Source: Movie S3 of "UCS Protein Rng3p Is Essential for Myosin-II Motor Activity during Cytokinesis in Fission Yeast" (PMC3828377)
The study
The authors use genetics, live imaging and assays of purified motors to ask how Rng3p, a UCS-family (myosin chaperone-like) protein, acts on the different myosins of Schizosaccharomyces pombe.

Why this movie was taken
To look at the myosin-I Myo1p, which localizes to endocytic actin patches, in living cells. Left panel, labelled wild-type; right panel, labelled rng3-65, a temperature-sensitive rng3 mutant. Both strains were grown at 37°C for 5 h, the restrictive temperature, to perturb Rng3p function in the mutant. The grey-scale signal is Myo1p-GFP. Each frame is a maximum projection of a deconvolved stack of 7 z-sections 0.3 µm apart, over the depth of the cell. Frames are 3 s apart; there are 21 frames, about 1 min in all. No clock or scale bar is visible in the frames supplied.

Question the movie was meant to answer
How do Myo1p patches behave over time in wild-type and rng3-65 cells, and how do the two strains compare in patch signal and lifetime?

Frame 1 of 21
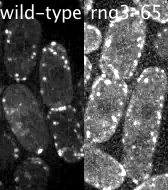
Myo1p, the single myosin-I of fission yeast, is working at endocytic actin patches in these cells. From other work, Myo1p binds the plasma membrane through its tail, promotes Arp2/3-driven actin branching and contributes motor force while clathrin-coated membrane is pulled inward against turgor. It stays largely at the membrane as the vesicle and its actin move inward, so each spot should brighten and fade in place over roughly ten to twenty seconds. Rng3p is thought to help myosin heads fold or stay active; the mutant tests whether Myo1p needs it to reach patches and turn over there.

After 5 h at 37°C, wild-type cells carry discrete Myo1p patches at the cortex, around tips and along sides, over a faint cytoplasmic pool. A row lines the junction between two cells, probably a division site where membrane traffic is concentrated. The rng3-65 cells also recruit Myo1p to cortical patches, so loss of Rng3p function has not abolished localization. Some mutant patches merge into larger patches or short stretches, and the cytoplasm looks hazier, but noise between those cells suggests stretched contrast, so brightness cannot be compared directly. Lifetimes need the coming frames.

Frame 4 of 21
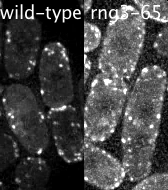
Endocytic sites are turning over in both strains, with Myo1p leaving some cortical sites and assembling at others within 9 s. In the lower-left wild-type cell, new patches build up along both sides while the bright tip patch persists; its neighbour loses two side patches and strengthens another farther along. The row at the cell junction stays bright, as expected if closely packed sites overlap in time.

The rng3-65 cells also exchange Myo1p: a large side patch in the upper cell disperses, another in the cell below is lost, and the long cell gains distinct patches. So reduced Rng3p function has not frozen Myo1p at the membrane, and at least some recruitment and release continue. A large cluster near one mutant tip persists throughout; it may be several overlapping patches or one slower site. These partial histories do not yet show whether average lifetimes differ.

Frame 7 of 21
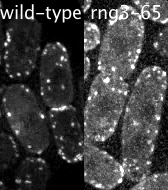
Both strains complete Myo1p departure at individual endocytic sites while starting new ones, so the patch cycle still runs when Rng3p is impaired. In the lower-left wild-type cell, a side patch that was building at 3 s is brightest at 9 to 12 s and lost by 18 s as a separate site brightens beside it, close to the roughly 16 s actin-patch cycle measured in other work (PMC4527290). That cell's tip patch loses only about a third of its signal and is still clear at 18 s, so a bright wild-type spot can outlast one cycle, perhaps as overlapping sites. The upper-left cell thins a side group as Myo1p assembles along its opposite side and around the tip, and its neighbour builds a new mid-cell patch over several seconds.

In rng3-65, the long cell's bright tip patch spreads out and then is gone within 6 s, and two strong mid-cell patches also disappear; small new ones appear at its other end. Release can therefore be quick without full Rng3p function, perhaps as actin disassembles and Myo1p detaches from the membrane. The persistent cluster in the adjacent cell shrinks to a more compact spot but has lasted 18 s; like the wild-type tip patch, it could be overlapping sites or a slow one. Average lifetimes remain unresolved.

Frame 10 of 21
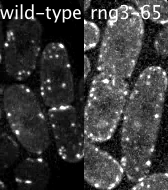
Myo1p keeps cycling through endocytic sites in both strains, and the two are still hard to tell apart by how fast ordinary patches disappear. In the upper-left wild-type cell, most of a side row empties within 9 s while patches gather at the lower tip. Its neighbour loses a bright pair below the tip but assembles a new side patch within about 6 s, and a faint mid-cell site strengthens. Staggered neighbours are expected if each site runs on its own clock.

In rng3-65, the upper cell's strong patches near its lower end stay bright for 3 s and are mostly lost by 6 s, while the cell below builds a row along one side. Its persistent cluster has now lasted 27 s, longer than a typical single patch. The lower-left wild-type cell holds comparable spots: its tip patch, though down to a little over half its peak, is still present at 27 s, and one patch on each of its sides has lasted about 20 s. One slow site, crowded overlapping sites or repeated use of one spot would all look like this, and so far such persistence is not a mutant trait.

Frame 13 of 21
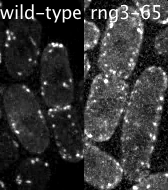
Myo1p is being redistributed within single cells as endocytic sites finish and others start, in both strains. In the wild-type cell above the junction, scattered spots behind the tip are lost within 9 s while a row of Myo1p patches assembles across the tip itself, probably new sites rather than old ones moving, since Myo1p stays membrane-bound. The junction's nearly continuous band resolves into separate beads, supporting closely packed individual sites over a static band. In the lower-left cell, the long-lasting tip patch is finally almost gone at 36 s, and a side patch that had been bright since about 6 s is lost too.

In rng3-65, the side row that had just built up in the cell beside the long cell is mostly gone by 9 s, and the long cell fills in patches along its opposite flank. Its bright lower-end patch, present since 18 s, dims by about a third. Impaired Rng3p therefore still permits recruitment and release at roughly wild-type pace for these sites. The persistent cluster loses its neighbouring streak and rounds up, and is still bright at 36 s, so it is outlasting the wild-type tip patch, but only by a little; slow turnover, crowding or repeated use still fit.

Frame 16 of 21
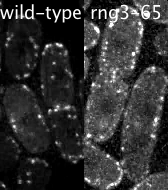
Endocytic sites keep renewing in both strains, and the clearest candidate for stalled Myo1p in the mutant has now turned over. In the rng3-65 cell beside the long cell, the persistent cluster near the upper neighbour is still bright at 39 s, breaks into smaller spots by 42 s and is no longer recognizable at 45 s. Breakup into separate spots favours several sites or repeated use of one region over permanently trapped Myo1p, though a slow site remains possible. As it goes, patches crowd into an irregular knot where this cell meets its upper neighbour, so new sites are still opening close by. The upper mutant cell meanwhile assembles a row of discrete patches along one flank within about 6 s, so recruitment is still fast. Its opposite shoulder keeps a long bright stretch, where crowded sites hide individual lifetimes.

In wild type, the cell above the junction loses its bright mid-cell pair within 9 s, gains two new mid-cell spots, and its tip row extends around the shoulders. The upper-left cell shifts patches toward its opposite side and lower tip. No consistent lifetime difference between strains is evident yet.

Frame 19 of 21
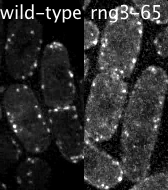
Neighbouring endocytic sites run on independent clocks even when Rng3p is impaired. On one side of the upper rng3-65 cell, a bright Myo1p patch dims by 48 s and is gone by 51 s, while the site just below it strengthens in place and stays bright at 54 s. Two fixed sites exchanging brightness like this could pass for one long-lived, sliding patch. The long stretch on that cell's shoulder resolves into two compact patches, so at least part of it was crowded sites. The opposite row thins within 6 to 9 s, and the long cell's strong mid-side patches shrink or disappear as a new one appears across from them.

In wild type, the cell above the junction loses its two mid-cell spots one after the other within 6 s while a side patch builds up. The lower-left cell keeps bright side patches for all 9 s, so persistence over this interval is not peculiar to the mutant. Lifetimes still overlap by eye; a modest average difference would need tracking.

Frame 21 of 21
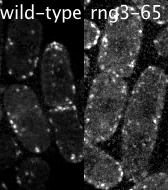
Myo1p is still being recruited rapidly to endocytic sites in rng3-65 at the end of the minute. The small mutant cell beside the upper cell goes from a couple of bright patches to a beaded arc along its edge within 6 s. The upper cell loses one of its two shoulder patches by 57 s while the other persists, and its lower-flank patch fades as a cluster strengthens nearer the tip. The cell below gains flank patches.

In wild type, the cell above the junction loses its bright side patch by 60 s as a lower one strengthens and small mid-cell spots appear. The lower-left cell loses one side patch, keeps its opposite row, and builds a strong tip patch within about a tenth of a cell width of the one it lost earlier, so this stretch of cortex hosts a second round.

Overall, neither strain stalls, and patch persistence overlaps. In other work, Myo1p with a defective motor domain fails to reach actin patches and decorates eisosomes, linear membrane domains, instead (PMC4527290). Cycling patches here therefore suggest that many Myo1p heads still work and need little Rng3p, although residual rng3-65 activity could suffice. The mutant's stronger haze may mean less Myo1p in patches, but contrast and expression could also explain it. Patch cycling alone does not measure motor force.

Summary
Myo1p gathers at endocytic sites on the plasma membrane. From other work, it promotes branched actin assembly and adds motor force during membrane internalization, then leaves. Here both strains repeated the recruitment and release of Myo1p for 60 s at many small, independently timed cortical sites.

In wild type, some side patches rose and fell within about 15 s, but a tip patch present at the start lost a third of its signal by 18 s and was nearly gone only by 36 s. Myo1p built up again at almost the same place by 54–60 s. A new row crossed the tip of the cell above the junction by 36 s and had spread onto its shoulders by 45 s. The junction stayed enriched throughout, probably through overlapping sites.

The rng3-65 cells also renewed their patches. Several disappeared within 6–9 s of being bright, and a flank row of discrete patches assembled in the upper cell by 45 s. One cluster stayed bright to 39 s, then broke up by 45 s. Mutant cells kept a stronger haze. Cytoplasmic signal fell by about half over the minute in both strains, so bleaching is the likely cause. Actin, cargo uptake and motor force were not visible.

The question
The movie answers this partly. Myo1p reaches cortical patches and turns over in both strains, so severe dependence on Rng3p is unlikely under these conditions (compare frames 1, 7, 13 and 16). In other work, Myo1p with a defective motor domain is absent from patches and sits on eisosomes, while actin patches last about 28–36 s instead of 16 s (PMC4527290); the discrete, cycling Myo1p here does not look like that. Persistence overlaps: the patch pattern loses half its self-similarity in about 8–11 s in four wild-type cells and 8–10 s in four mutant cells. The longest compact mutant cluster breaks up by frame 16, which argues against permanent trapping, and the wild-type tip patch lasted nearly as long. A modest lifetime difference cannot be excluded, given 3 s sampling, crowding, projection and few cells.

Patch signal is less certain. As displayed, patch peaks stand about 4 to 5 times above cytoplasm in wild type and about 2 times in the mutant throughout. Different display scaling, clipped bright patches, expression or background could cause this, so equal or unequal Myo1p per patch cannot be judged without calibrated intensities. Residual rng3-65 function also remains possible.

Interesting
1. Some cortical regions seem to be used repeatedly: one flank of the lower-left wild-type cell carries patches at 18, 36, 45 and 60 s, its tip patch returns after an interval of near absence, and the mutant cluster may be similar. Local lipids or coat proteins could favour new sites. Confidence is moderate. Faster imaging with a clathrin or coat marker and Myo1p would separate reuse from slow sites.

2. Many patches line cell sides, in both strains. Growth at 37°C may have spread endocytosis away from the tips, though cell-cycle stage could matter. The distribution is clear; the cause is a guess. Mapping patches by cell-cycle stage at 25°C and during the 37°C shift would test it.

3. The long rng3-65 cell is about as long as the divided wild-type pair and has two dark regions excluding Myo1p, probably two nuclei, but no straight Myo1p band between them, whereas the wild-type junction has one. Two other mutant cells share an irregular knot of patches where they meet. This could reflect failed or disorganized division, as expected if the mutation impairs myosin-II in the contractile ring, or simply a cell caught before septation. Confidence is low. DNA and septum stains with a contractile-ring marker, scored in many cells, would decide.

